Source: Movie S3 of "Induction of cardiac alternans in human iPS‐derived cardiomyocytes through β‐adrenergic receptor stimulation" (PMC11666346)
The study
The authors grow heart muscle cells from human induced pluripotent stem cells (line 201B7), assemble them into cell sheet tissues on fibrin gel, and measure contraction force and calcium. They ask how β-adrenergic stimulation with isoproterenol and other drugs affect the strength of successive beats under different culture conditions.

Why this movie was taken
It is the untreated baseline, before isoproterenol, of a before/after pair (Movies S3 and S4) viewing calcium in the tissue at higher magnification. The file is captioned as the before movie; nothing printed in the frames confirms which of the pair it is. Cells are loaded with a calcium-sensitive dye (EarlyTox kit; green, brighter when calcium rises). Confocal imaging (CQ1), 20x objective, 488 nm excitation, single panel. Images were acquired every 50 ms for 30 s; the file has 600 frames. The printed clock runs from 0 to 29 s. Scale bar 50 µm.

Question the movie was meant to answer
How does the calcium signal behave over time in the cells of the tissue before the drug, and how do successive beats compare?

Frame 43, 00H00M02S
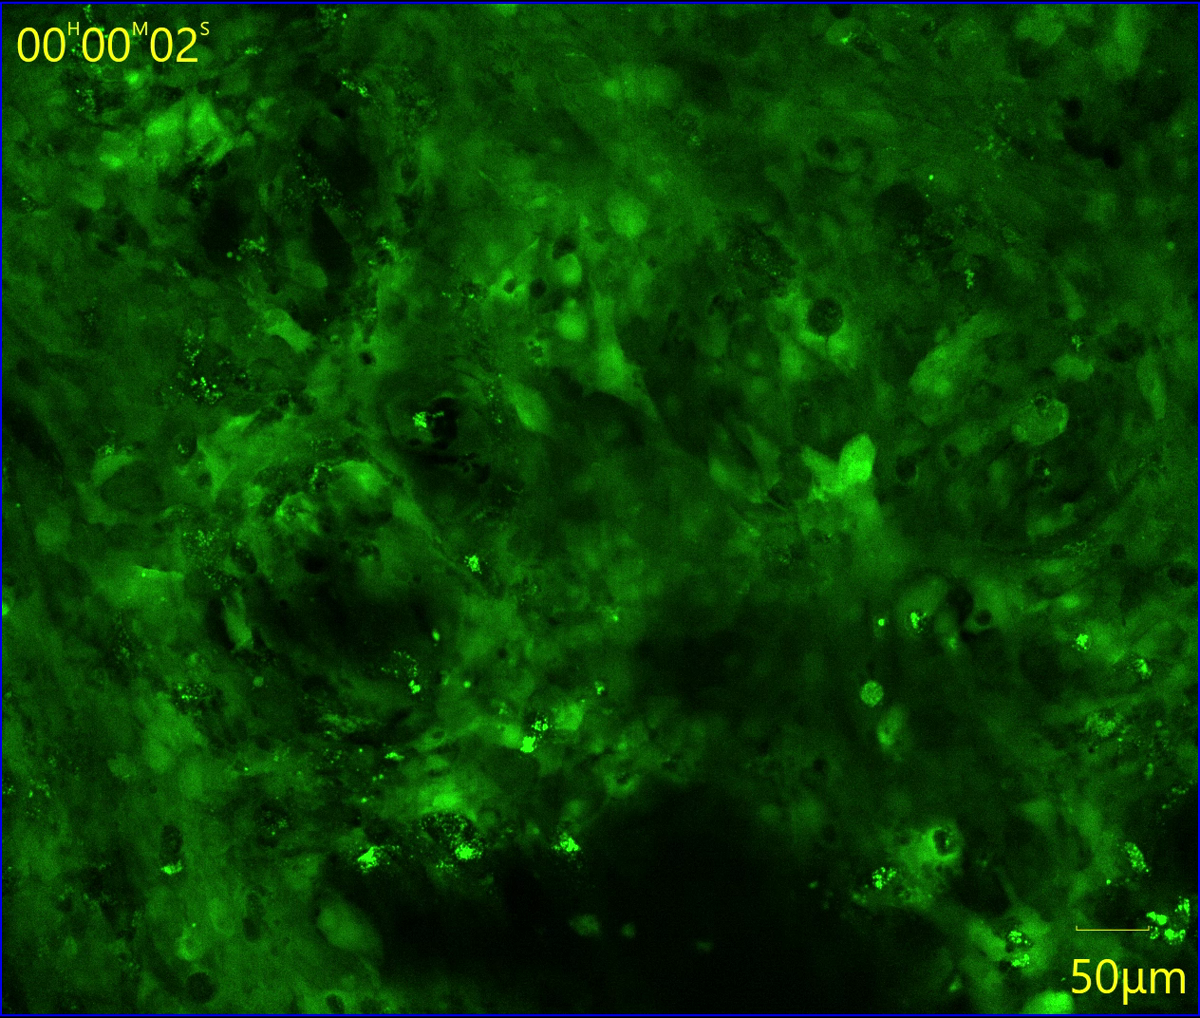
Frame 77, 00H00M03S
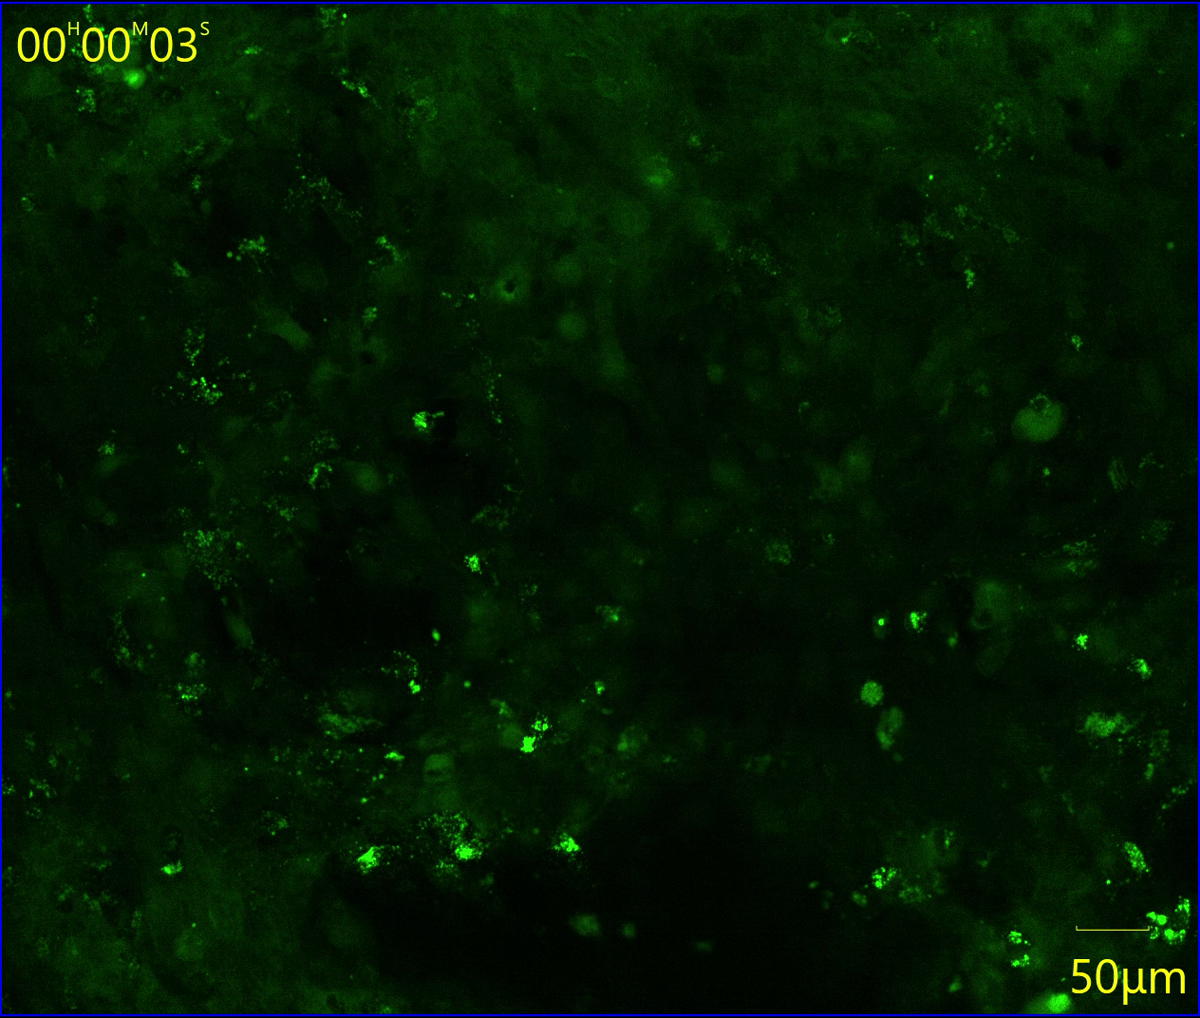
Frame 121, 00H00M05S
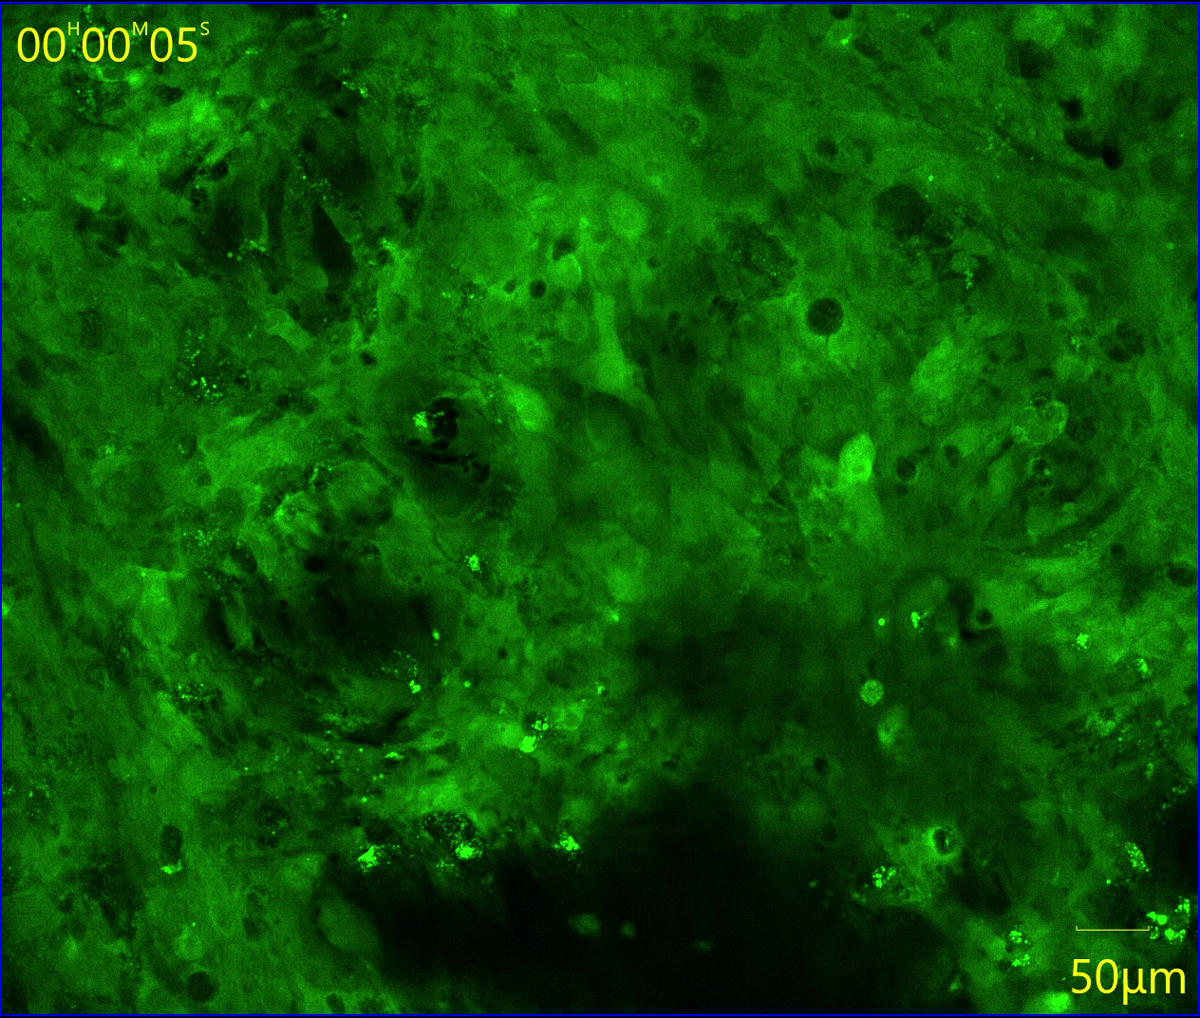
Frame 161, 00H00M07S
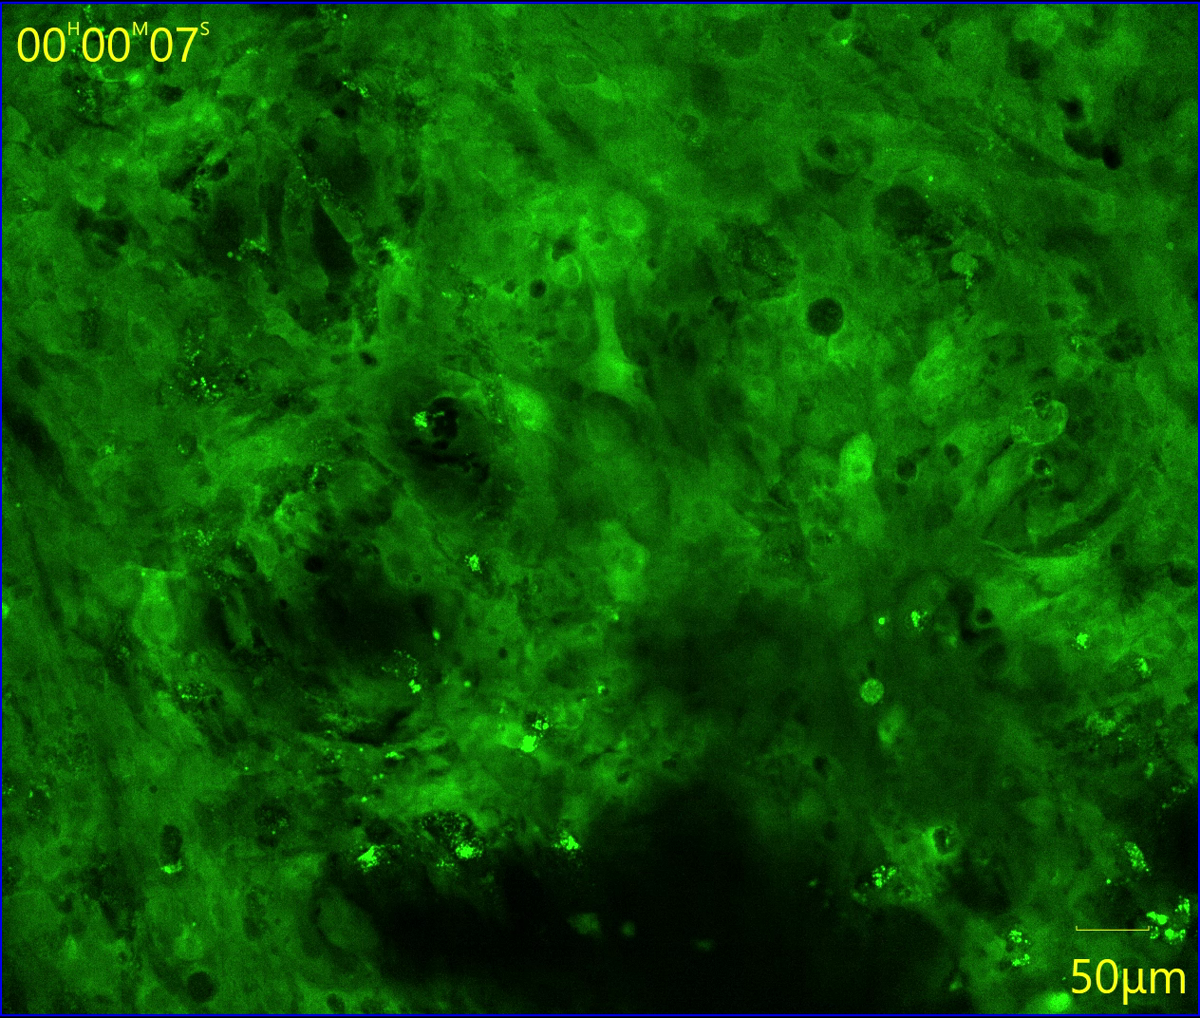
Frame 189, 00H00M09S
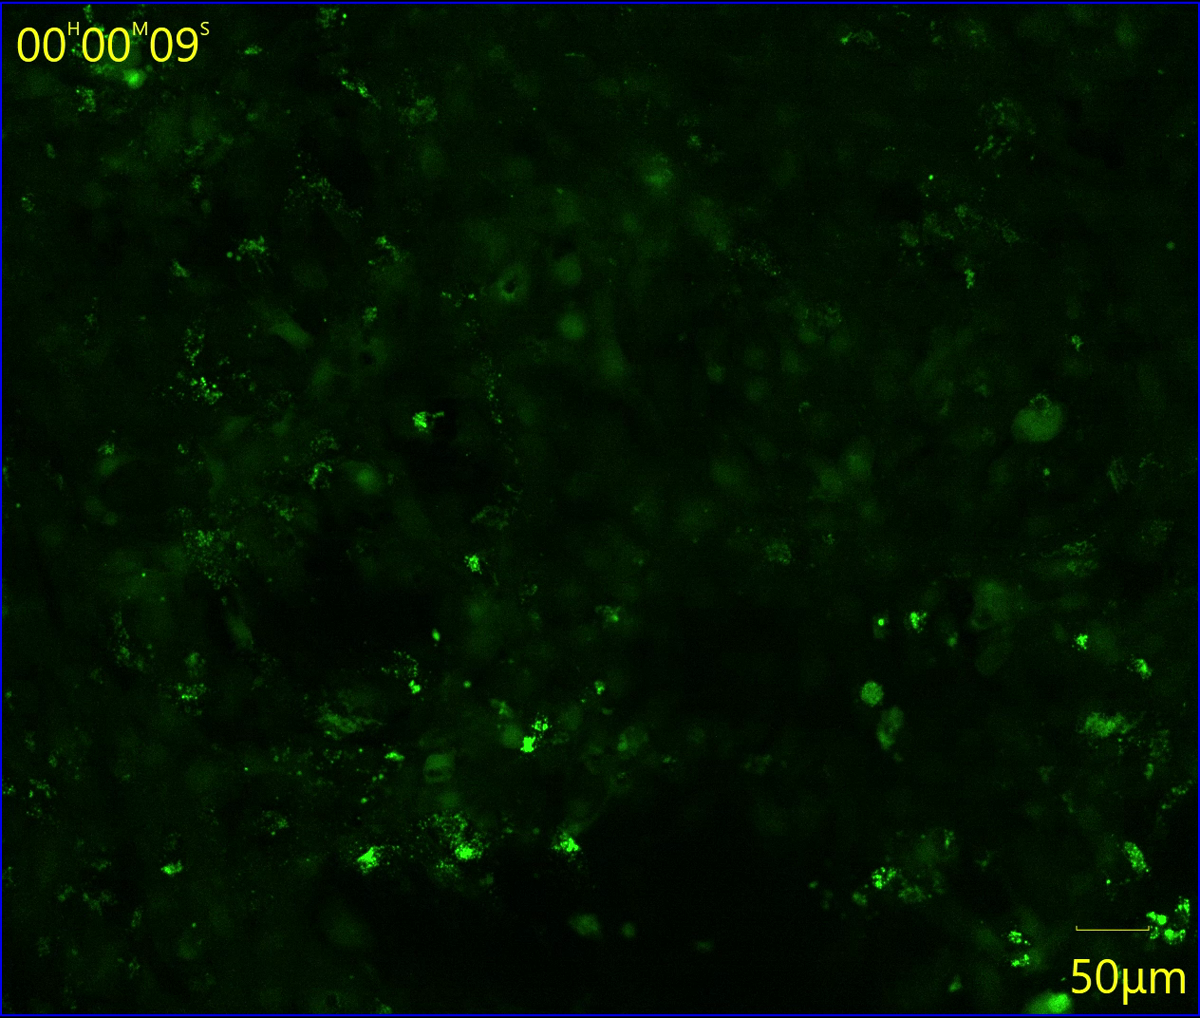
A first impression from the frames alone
Contraction movement grows about ninefold over fourteen untreated beats while the calcium peak does not grow. Seen: by the notes' measurements, gap-edge granules move about 0.5 µm at the second calcium peak and nearly 5 µm at the fifteenth, rising at every beat, while the peak dye signal falls about 15% and interval and decay shape stay the same. In the close-ups the gap-edge granules are visibly displaced at late peaks (frames 530, 571) compared with rest, and much less so at early ones. Known: contraction strength depends on calcium and on how the myofilaments respond to it. Inference: the calcium-to-movement link changes within 30 s of continuous 488 nm light. Candidates are relief of a light-sensitive myosin inhibitor such as blebbistatin (nothing says it was present), a phototoxic or redox change in the myofilaments, warming, or loosening of the sheet from its support. A dye near saturation could hide a larger calcium peak, but the unsaturated shoulder is also unchanged. If real, the illuminated baseline is not mechanically steady, which matters for a before/after drug pair.

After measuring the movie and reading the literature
Heart tissue twitches strengthen during blue-light calcium imaging
In two films of human stem-cell-derived heart muscle taken under blue light, each 30 seconds long, the tissue moved further and further with its beats although the calcium signal did not grow; light weakening a myosin-blocking drug named in the Methods is the likeliest cause, but it was not tested.

The cause proposed here is untested: no film lacks blue light, none has a dark pause, none is known to lack the inhibitor. What is seen is firm.

A heart muscle sheet at a steady rhythm should move about equally on every beat. In this baseline film it does not. Across 108 tracked granules, median movement rises from 0.31 to 1.97 µm over fourteen complete beats, up at 13 of 13 steps; 107 of 108 granules end larger. Noise is 0.02 µm. 'Ninefold' fits the gap edge (0.51 to 4.89 µm); the typical granule grows 5.6-fold. Growth is uneven, 2.8-fold at the top and 9.7-fold low down, and early vectors point differently, although one spatial pattern carries 98.6% of the variance.

Calcium does not drive it. The peak falls 14% raw and 5% as dF/F0, and beats stay 41 frames apart. Its shape changes somewhat: the plateau sinks from 0.47 to 0.44 of the peak and half-width shortens from 546 to 438 ms. Bleaching over fixed background or changed buffering could do this; I cannot separate them.

Movie S4, after isoproterenol, repeats the growth: strong beats 0.38 to 1.05 µm, 13 of 14 steps up, 124 of 128 granules, with strong-beat dF/F0 3.78 to 3.63. It starts small again, which suggests a process that restarts with each recording. The caution is that field, perhaps tissue, and drug state differ. S1 and S2 show no growth but cannot resolve motion; S5 is a hand-held view.

The calcium-imaging Methods add 25 µM para-aminoblebbistatin 'to stop the beating'. The wording is tied to well plates; use on the sheets is my inference. The simplest account is that myosin begins blocked and light lifts the block: 60%. Direct light action on cells or myofilaments, 20%, fits the same data. Loosening is favoured by the uneven growth but opposed by small resting shift and by S4; warming is opposed by the constant interval.

Light inactivation of blebbistatin itself is known. This derivative is reported photostable by absorption spectrum (PMC4886532), which counts against my reading and would also make it informative if true. I found no printed report of contraction returning this way in heart tissue, in a limited search. The source's calcium figure, Figure 3, plots only well plates.

None of this undermines the paper's alternans: force was measured separately, without imaging. It does mean movement in these two films has no steady baseline. A dark interval in one field, with and without inhibitor, would decide.

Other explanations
1. Light acting on myofilaments or cells directly (redox, phototoxic, dye-sensitised), inhibitor or not: about 20%. Fits both movies equally well; only an inhibitor-free sheet separates it from the favourite. Against: resting shift small, rhythm fixed. 2. Mechanical loosening or slack take-up: about 8%. For: uneven growth, changing early directions. Against: one pattern from about beat 6, small resting shift, small start in S4. 3. Warming by light or stage: about 5%. Against: interval constant at 41 frames in S3 and near 19 (18-20) in S4; 25%-level calcium width changes 2%. The shortened calcium half-width is a point for it. 4. Potentiation after rest or handling: about 3%. Against: calcium peak does not rise. 5. Tracking, brightness or stage-shift artefact: <2%. Brightness falls while movement rises, vectors differ in direction, noise 0.02 µm; but the intended static control failed (gap bodies move 0.25 to 4.39 µm with the beat). 6. Hidden calcium growth from dye saturation: about 2%; the lower plateau falls too.

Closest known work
Nearest opened: PMC4886532. Same: says blebbistatin degrades relatively rapidly under blue light and its activity decreases quickly. Different: says para-aminoblebbistatin's absorption spectrum is not considerably altered at 480±10 nm; passages read show no cardiac contraction returning under the imaging beam. Left as new: growing movement in iPSC heart tissue at non-rising calcium during 488 nm imaging, with the photostable derivative in the Methods. PMC11118826 (opened): para-aminoblebbistatin in zebrafish hearts stops contraction and raises calcium; 5 s recordings; no light-driven recovery in passages read. PMC10952556 (opened): review of optical mapping of contracting hearts; passages returned concern motion artefact. PMC13481002 (abstract; opened at a check, no passage matched): blebbistatin reduces calcium buffering in iPSC atrial myocytes. PMC5746517 (abstract only): blebbistatin stabilises the thick-filament OFF state.

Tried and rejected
Duplicate frames and display saturation: not found. Stage shift: vectors point in different directions. Static control: failed, gap bodies are dragged with the tissue. Partial first beat (frames 1-10): begins after its movement peak, so no peak to measure (0.02 of final displacement). S1/S2 as lower-magnification controls: no growth, but not interpretable. S4: some granules jump between matches, so medians were used; the weak-beat projection is noisy (0.68 to 1.31 late). Searches for light-restored contraction under blebbistatin-type inhibitors found no direct report; not exhaustive.

